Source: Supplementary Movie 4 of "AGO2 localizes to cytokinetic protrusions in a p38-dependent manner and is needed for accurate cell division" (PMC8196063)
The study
The authors use immunofluorescence, live imaging and image analysis to ask where AGO2, a core protein of the RNA-silencing machinery, is found in human cells, including in thin membrane protrusions between cells. They sort tubes joining paired cells into two types, "open-ended" and "close-ended".

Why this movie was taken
It follows AGO2 live in the close-ended type, which the supplement calls an intercellular bridge; other movies show the open-ended type. Cells were transiently transfected with AGO2-GFP (green). The cell line is not stated for the movie; it is probably NTHY ori 3-1 (human thyroid epithelial). Single panel, confocal microscope with a 63x objective. The video was processed with ImageJ "Find Edges", so bright lines mark sharp changes in intensity, not the amount of AGO2; evenly bright or evenly dark areas both look dark. Filming began 18 h after transfection, stated as every 30 s for 45 min; the file has 70 frames, so the exact time per frame is unsure. No clock or scale bar.

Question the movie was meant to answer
How do the AGO2-GFP signal and the bridge between the paired cells behave over time?

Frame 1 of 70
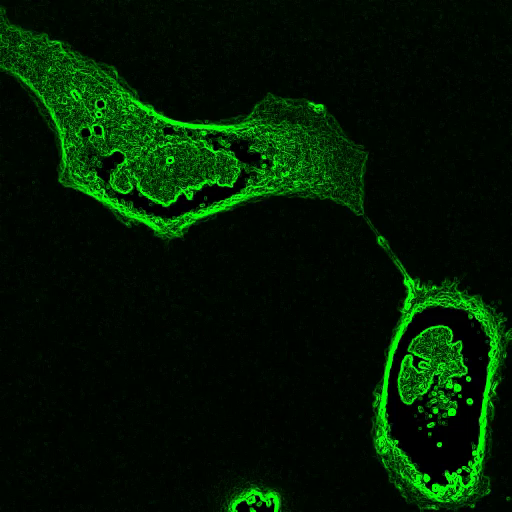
AGO2 is the core of the RNA-silencing complex: loaded with a microRNA, it binds matching mRNAs and represses or cuts them, mostly in the cytoplasm. Here AGO2-GFP is followed in two cells joined by a thin membrane bridge, to learn whether the bridge holds AGO2 and how long the connection lasts. The authors class it as a close-ended, cytokinetic bridge, although this pair's division was not filmed; a closed bridge should limit cytoplasmic exchange.

One partner is spread and elongated, with a broad, thin lamella ending in a corner from which the bridge leaves. The other is more compact and probably thicker, with short spiky protrusions around its margin. Around each nucleus the cytoplasm is so rich in AGO2-GFP that the signal saturates: edge filtering turns these areas flat black, without even the noise of the empty background. The lobed outline inside them is therefore where signal drops below saturation; it includes the nucleus but may not trace its envelope. The small rings within the compact cell's saturated cytoplasm are spots of weaker signal, possibly vesicles that exclude AGO2. The spread cell's round dark bodies are bright with AGO2-GFP, not empty.

The bridge is intact and fairly straight, suggesting tension. Its paired edges show that AGO2-GFP extends into it, and a small swelling lies along its length, possibly the midbody or trapped cargo. One frame cannot show transport.

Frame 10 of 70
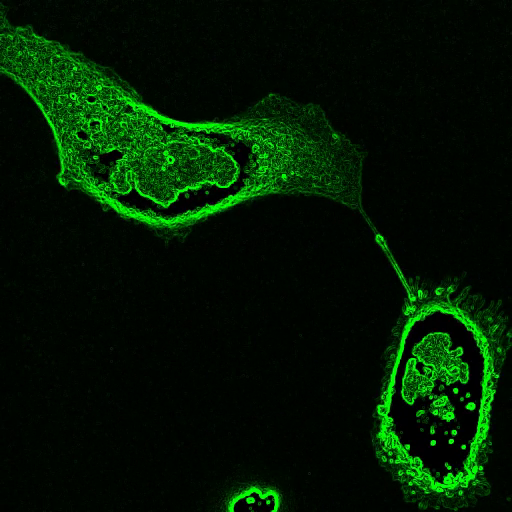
The compact cell is pulling in its margin while staying tethered to its partner, so the bridge stretches rather than breaks. Its bright rim draws inward, most clearly on the side facing the bridge, leaving a fringe of longer finger-like processes. These are probably retraction fibres, still stuck to the substrate as actomyosin shrinks the cell. The small round profiles around its lower margin could be blebs or protrusions seen end-on; a slight focus shift as the cell rounds could exaggerate both.

The broad base of the bridge narrows and breaks up into beads, as if cortex and cytoplasm had withdrawn from it. The bridge is roughly a quarter longer, mostly on the compact cell's side, and its paired edges still show AGO2-GFP inside. The swelling barely moves as both ends recede, which fits an anchored midbody better than travelling cargo. The spread cell only trims its lower corner, while vesicle-like rings near the compact cell's nucleus reshuffle.

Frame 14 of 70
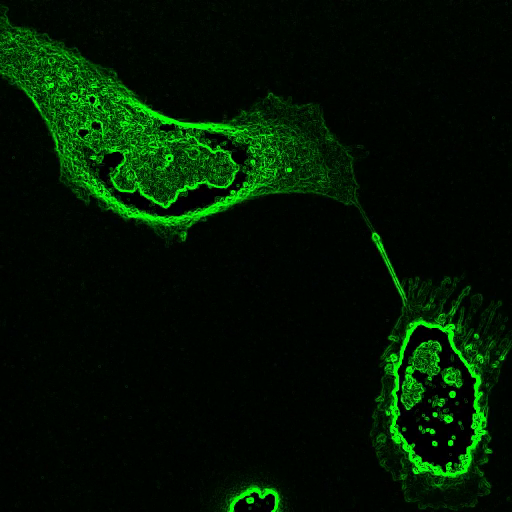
The compact cell keeps contracting, but its thin, still-adherent margin now separates the retreating body from the bridge. Its thick rim draws in on most sides and dents on the flank beside the long processes. These lengthen behind the rim like retraction fibres, and a faint skirt remains below. Actomyosin contraction against persistent adhesions would explain this.

The bridge holds but lengthens only about a tenth, far less than the body recoils, and its end now rests on the faint margin where the beads have cleared. Adhesions there probably take some of the load. The swelling shifts slightly with the spread cell's corner, which also pulls back, leaving a short fibre, so nearly all the stretch falls on the compact-cell arm. The swelling is therefore not anchored to the substrate; it may be fixed within the bridge, but this small shift cannot show that. AGO2-GFP transport is still not evident.

The compact cell's nuclear profile splits into three islands. This most likely reflects saturated, AGO2-GFP-rich cytoplasm closing over it as the cell thickens, rather than nuclear fragmentation.

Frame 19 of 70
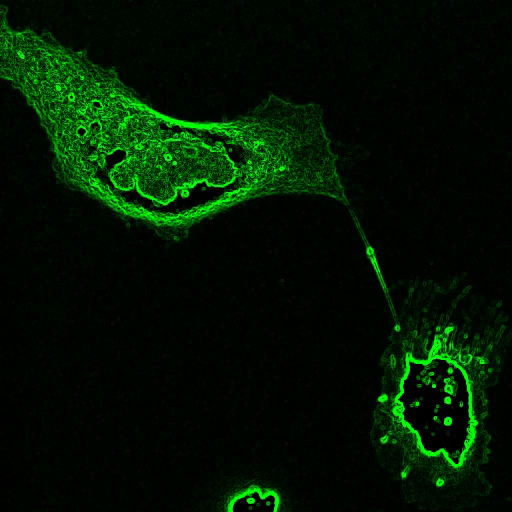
The compact cell keeps contracting, and its pull now reaches the bridge, which stretches by about a fifth without breaking. As the body recoils, a bead forms at the bridge's compact-cell end and moves steadily toward that cell across the thin margin, so the adhesions holding this end have probably yielded. The bead could be AGO2-GFP-containing cytoplasm gathered at the attachment; directed transport is not shown. As the bridge shifts away from the fringe of retraction fibres, a thin side fibre is drawn out between the two, probably an old adhesive contact that has not let go.

The swelling stays put at first, then follows the pull while the spread cell's corner retreats the other way. The spread-cell arm lengthens by about a third and the other by about a seventh, and that unequal stretch fits a stiffer midbody-like element between two compliant arms.

The compact cell's nuclear islands shrink gradually and almost vanish, favouring thickening or a focus change over fragmentation. Nuclear envelope breakdown before mitosis is possible, but the dented, angular body argues against mitotic rounding. Its outer retraction fibres stay anchored but grow fainter, perhaps as cytoplasm drains from them.

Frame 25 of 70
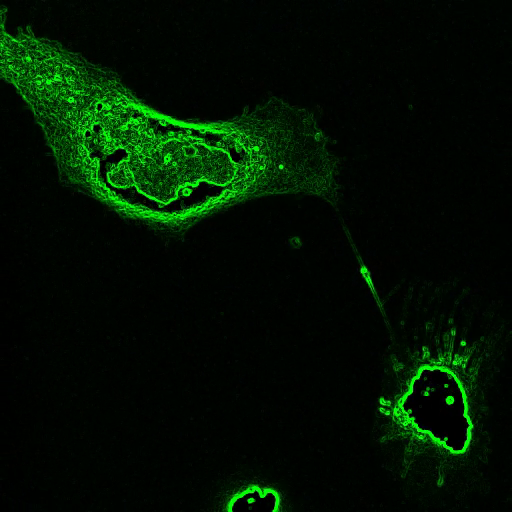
The compact cell now draws the swelling toward itself while the spread cell's side of the bridge stretches to compensate. A thin side fibre joins the bridge to the retraction fibres, and its foot does not keep step with the swelling. The swelling advances first and closes about a quarter of the gap; the foot then slips after it and half reopens the gap. The fibre therefore probably grips the bridge and slides along it in steps, so spacing from its foot cannot tell a fixed swelling from moving AGO2-GFP cargo.

The spread cell's segment lengthens by nearly a half as its corner retreats and blunts. The bridge's other end fades into the compact cell's margin, where the earlier bead disappears within a few frames. Both arms look fainter than the swelling, perhaps because they are thinning, though focus or bleaching could contribute.

The compact cell's body shrinks more slowly and smooths its dent and lower spike, probably as actomyosin tension evens out its cortex. This smoothing weakens my earlier argument against mitotic rounding, but the body remains wedge-shaped and no chromosomes are labelled.

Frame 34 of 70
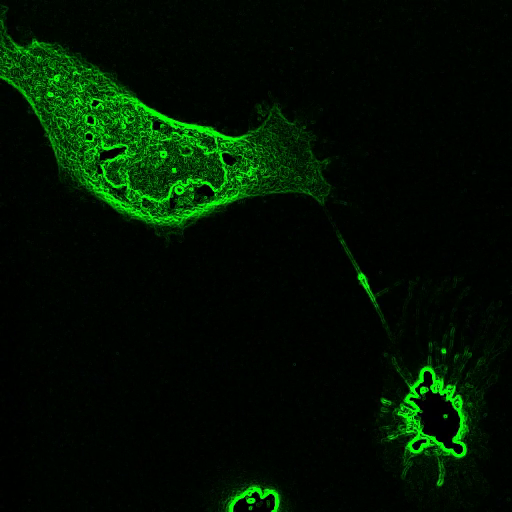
The compact cell switches from smooth shrinkage to blebbing, probably because its contracting cortex has raised internal pressure enough to push membrane off the cortex. The body shrinks steadily at first. Late in the interval, rounded bulges swell quickly on the side away from the bridge, then another beside the bridge's root. Their featureless interiors resemble the body's, so AGO2-GFP-rich cytoplasm probably flows into them. Extreme contraction, apoptosis and mitotic exit all remain possible; without chromatin or death markers they cannot be separated.

The bridge survives, and paired edges now run nearly to the body, perhaps as the retreating body uncovers the connection. The spread cell's corner pulls back between sharper concave edges, stretching its arm by about a fifth, while the swelling drifts slightly toward the compact cell. The side fibre's foot moves a third closer to the swelling, as expected if this junction slides along the bridge. AGO2-GFP transport remains unproven.

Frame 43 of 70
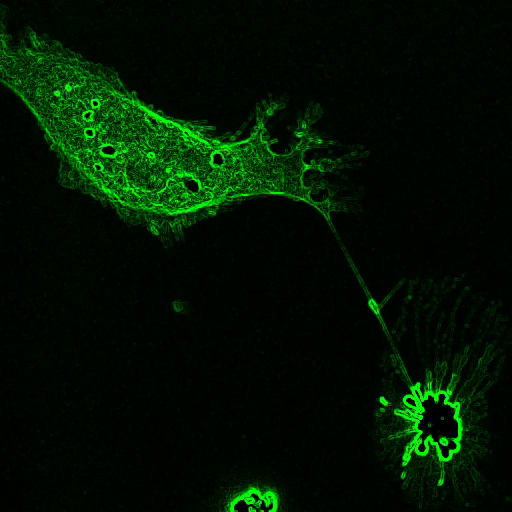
The spread cell now begins to give up its lamella. Its front caves into concave arcs between branched strands that stay attached, so actomyosin probably retracts the edge between persistent adhesions. The corner carrying the bridge tapers toward its partner. The spread cell's nuclear outline fades because the saturated perinuclear cytoplasm that framed it has shrunk to a few round dark bodies, while fine fibres sharpen around both cells. A focus shift toward the substrate could explain much of this, so envelope breakdown is not established.

A bright AGO2-GFP bead appears partway along the side fibre, moves in even steps over three frames to the bridge, and merges at the junction. This is the clearest travelling spot so far: AGO2-GFP-bearing cytoplasm or cargo sliding in along the fibre, or a drifting particle caught on it. The swelling moves steadily toward the compact cell, lengthening the spread-cell arm by about a fifth and shortening the other by about a quarter, perhaps because the compact cell absorbs its arm. The junction first travels ahead of the swelling as the side fibre stretches, then snaps back against it in one frame, which suggests a tensed, slipping attachment.

The compact cell's bulge beside the bridge root is withdrawn almost at once and its margin becomes fingered, so this blebbing is at least partly reversible; apoptosis remains possible.

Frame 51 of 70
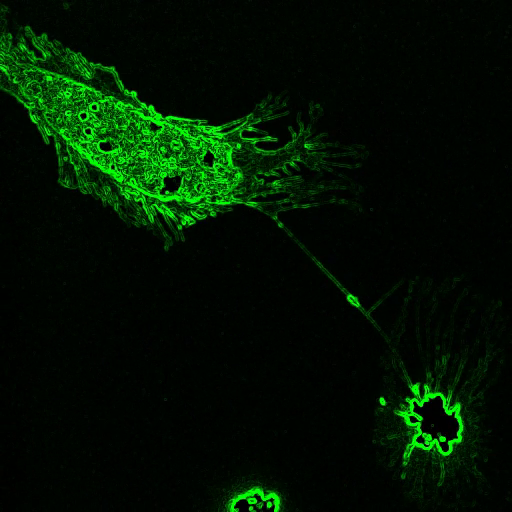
The spread cell now collapses its lamella and becomes the stronger puller on the bridge. Its front is drawn back toward the body, leaving branched strands as retraction fibres, and similar fibres bare along both flanks. Actomyosin is probably shortening the cell faster than its adhesions release. Its dark bodies turn angular, and one transiently enlarges; these bodies are saturated signal, so AGO2-GFP-rich cytoplasm is probably piling up there as the cell thickens.

The bridge lengthens by about 15% without breaking and swings after the retreating corner. It also bends, showing that the side fibre, itself stretched, and probably adhesions near the compact cell hold it sideways. The swelling first drifts toward the compact cell until it meets the fibre's junction, then reverses and pulls away. Reversal as the opposing pull grows, with both arms lengthening, favours passive carriage over directed AGO2-GFP cargo transport, though neither is proven.

The compact cell mostly shortens its fingers, so its contraction has nearly stalled.

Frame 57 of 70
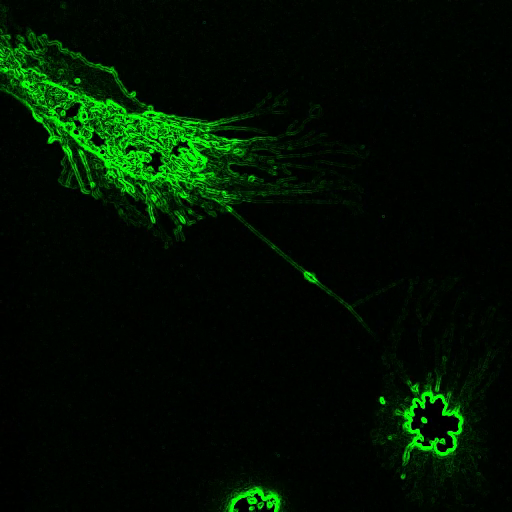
The spread cell's collapse accelerates, and it hauls the bridge and its swelling away from the compact cell. Its front recoils among straightening retraction fibres while its body narrows away from a persistent outer rim on one flank, probably because actomyosin shortens the cell body faster than peripheral adhesions yield. The compact cell only reshapes its lobes and stays about the same size.

The bridge lengthens by roughly a fifth, almost entirely beyond the swelling. The spread-cell arm keeps nearly constant length, so the swelling travels with the retreating corner, favouring passive carriage over AGO2-GFP cargo transport. The side fibre stretches and holds its junction back, so the swelling-to-junction gap more than doubles.

The compact-cell arm fades into a gap before that cell's root. It may be thinning, losing AGO2-GFP, leaving focus or starting to break. The bridge still bends at the junction instead of aligning with the side fibre, and does not spring back, so something on the compact-cell side, perhaps this faint arm, probably still carries load; severing is not established.

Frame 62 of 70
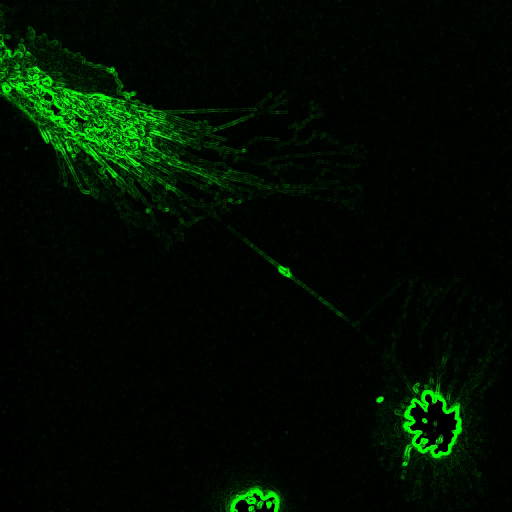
The spread cell's body keeps recoiling, but part of its pull now ends on an adherent fringe instead of reaching the bridge. Its front and lower flank thin into long, straight fibres converging on the narrowing body, probably contractile cytoplasm withdrawing between surviving adhesions. Its dark patches shrink from the front backward, as expected if AGO2-GFP-rich, saturated cytoplasm is drawn rearward, though a focus shift toward the substrate could contribute.

The swelling jumps toward the spread cell early, then nearly stalls while the body continues to retreat. The bridge's root now fades into the fringe left behind, repeating what happened earlier at the compact cell.

The side fibre's junction moves the opposite way, toward the compact cell, so the swelling-to-junction segment nearly doubles, by stretch, sliding or both. The fibre alone would not pull its junction that way, so a load-bearing link to the compact cell probably persists, although that arm is fainter still. AGO2-GFP transport remains unproven. The compact cell only reshapes its lobes.

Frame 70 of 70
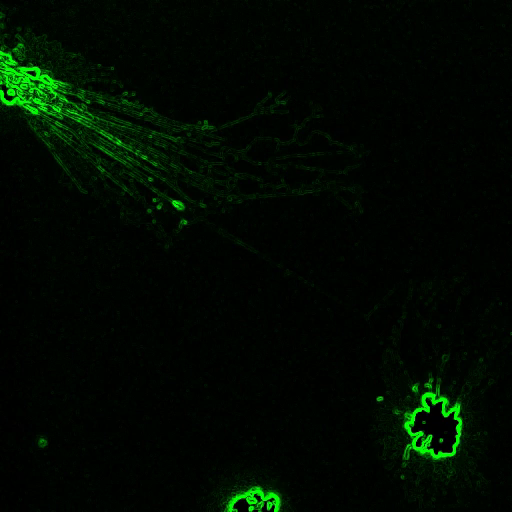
The spread cell's recoil now drags the swelling into its own fringe of retraction fibres, leaving a faint thread toward the partner. The swelling moves throughout and fastest at the end, passing the place where the bridge's root seemed anchored. My reading that the fringe absorbed part of the pull therefore did not last. The swelling covers about the same distance as the retreating body front, so passive carriage remains likelier than AGO2-GFP transport, though sliding cannot be excluded.

The swelling-to-junction segment becomes about two and a half times longer. At first its bright stretch next to the swelling keeps its length and travels along, while a much fainter thread is drawn out behind it. In the last few frames the bright stretch dims and lags, so the tube is probably thinning and losing AGO2-GFP, with focus a possible contributor.

The compact-cell arm sinks to background early in the interval. Soon afterwards the junction snaps toward the side fibre's anchor, shortening that fibre by about a sixth in one frame, as expected if the link to the compact cell gave way. The thread then ends visibly on the side fibre rather than on the compact cell. The remaining kink suggests some restraint; abscission is not shown.

One long retraction fibre vanishes abruptly while its branched tip stays, consistent with rupture, and the persistent outer rim fragments into beads. The compact cell barely changes.

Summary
AGO2, the microRNA-guided silencing protein, fills the cytoplasm of two cells and their thin bridge, so AGO2-GFP also traces cell mechanics. Times are approximate, the first from 30 s per frame and the second from 45 min in total. The compact cell contracted first, leaving retraction fibres and stretching the bridge; it lost most of its area by about frame 25 (12 or 16 min) and shrank slowly after that. It blebbed near frame 34 (16 or 22 min). The spread cell withdrew its lamella from about frame 43 (21 or 27 min), then recoiled faster, probably because actomyosin overcame its adhesions. The visible bridge more than doubled in length by frame 57 (28 or 37 min). Its swelling moved toward the compact cell, reversed near frame 48 as the opposing pull grew, and ended within the spread cell's fibres at frame 70 (35 or 45 min). The bridge therefore behaves as a compliant, load-bearing tether, pulled by each partner in turn.

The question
The movie answers this partly. The bridge stays visibly continuous and AGO2-GFP-positive through the first cell's contraction and much of the second's, stretching and swinging without a seen break (through about frame 56). Its compact-cell arm then fades and is lost from view by frame 63. Between frames 65 and 66 the side fibre's junction recoils, so that link probably gave way, and by frame 70 only a faint thread runs from the spread cell to the side fibre. A membrane cut is not seen. Paired edges show AGO2-GFP along the bridge, and the swelling carries signal throughout. The swelling follows whichever cell pulls, so passive carriage is likelier than transport. The best candidate for transport is a small bead that runs along the side fibre into the bridge at frames 37–39, though it could be a drifting particle. Edge filtering hides AGO2 amount, and nothing shows exchange between cells or that the bridge is closed.

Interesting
First, the swelling keeps its identity while the arms thin around it. It could be the midbody, trapping AGO2-rich cytoplasm; I am moderately confident that it is a discrete structure, but not of its identity. Live midbody markers such as MKLP1 or CEP55, with photobleaching of AGO2-GFP, would test this.

Second, the partners contract one after the other. Tension passed through the bridge might trigger the second collapse, but in the authors' open-ended movie 1 a neighbour with no visible tube also pulls in its margin, so a bridge is not needed. Light damage, transfection stress, apoptosis or mitotic entry are equally possible; confidence in coupling is low. In other cells, pulling on the bridge delays ESCRT-driven abscission in HeLa (PMC9730121) but can rupture it mechanically in fibroblasts (PMC5823655), so the late loss here could be mechanical. Laser-cutting the bridge, lower light doses, myosin inhibition, and chromatin, caspase and ESCRT-III reporters would separate these.

Third, a side fibre joins the bridge, and its junction moves in slips and snaps relative to the swelling while the bridge kinks there. It may be a sliding adhesive guy-line; I am moderately confident that it bears load. Cutting it should straighten the bridge, and membrane and adhesion markers would show whether the two are fused.

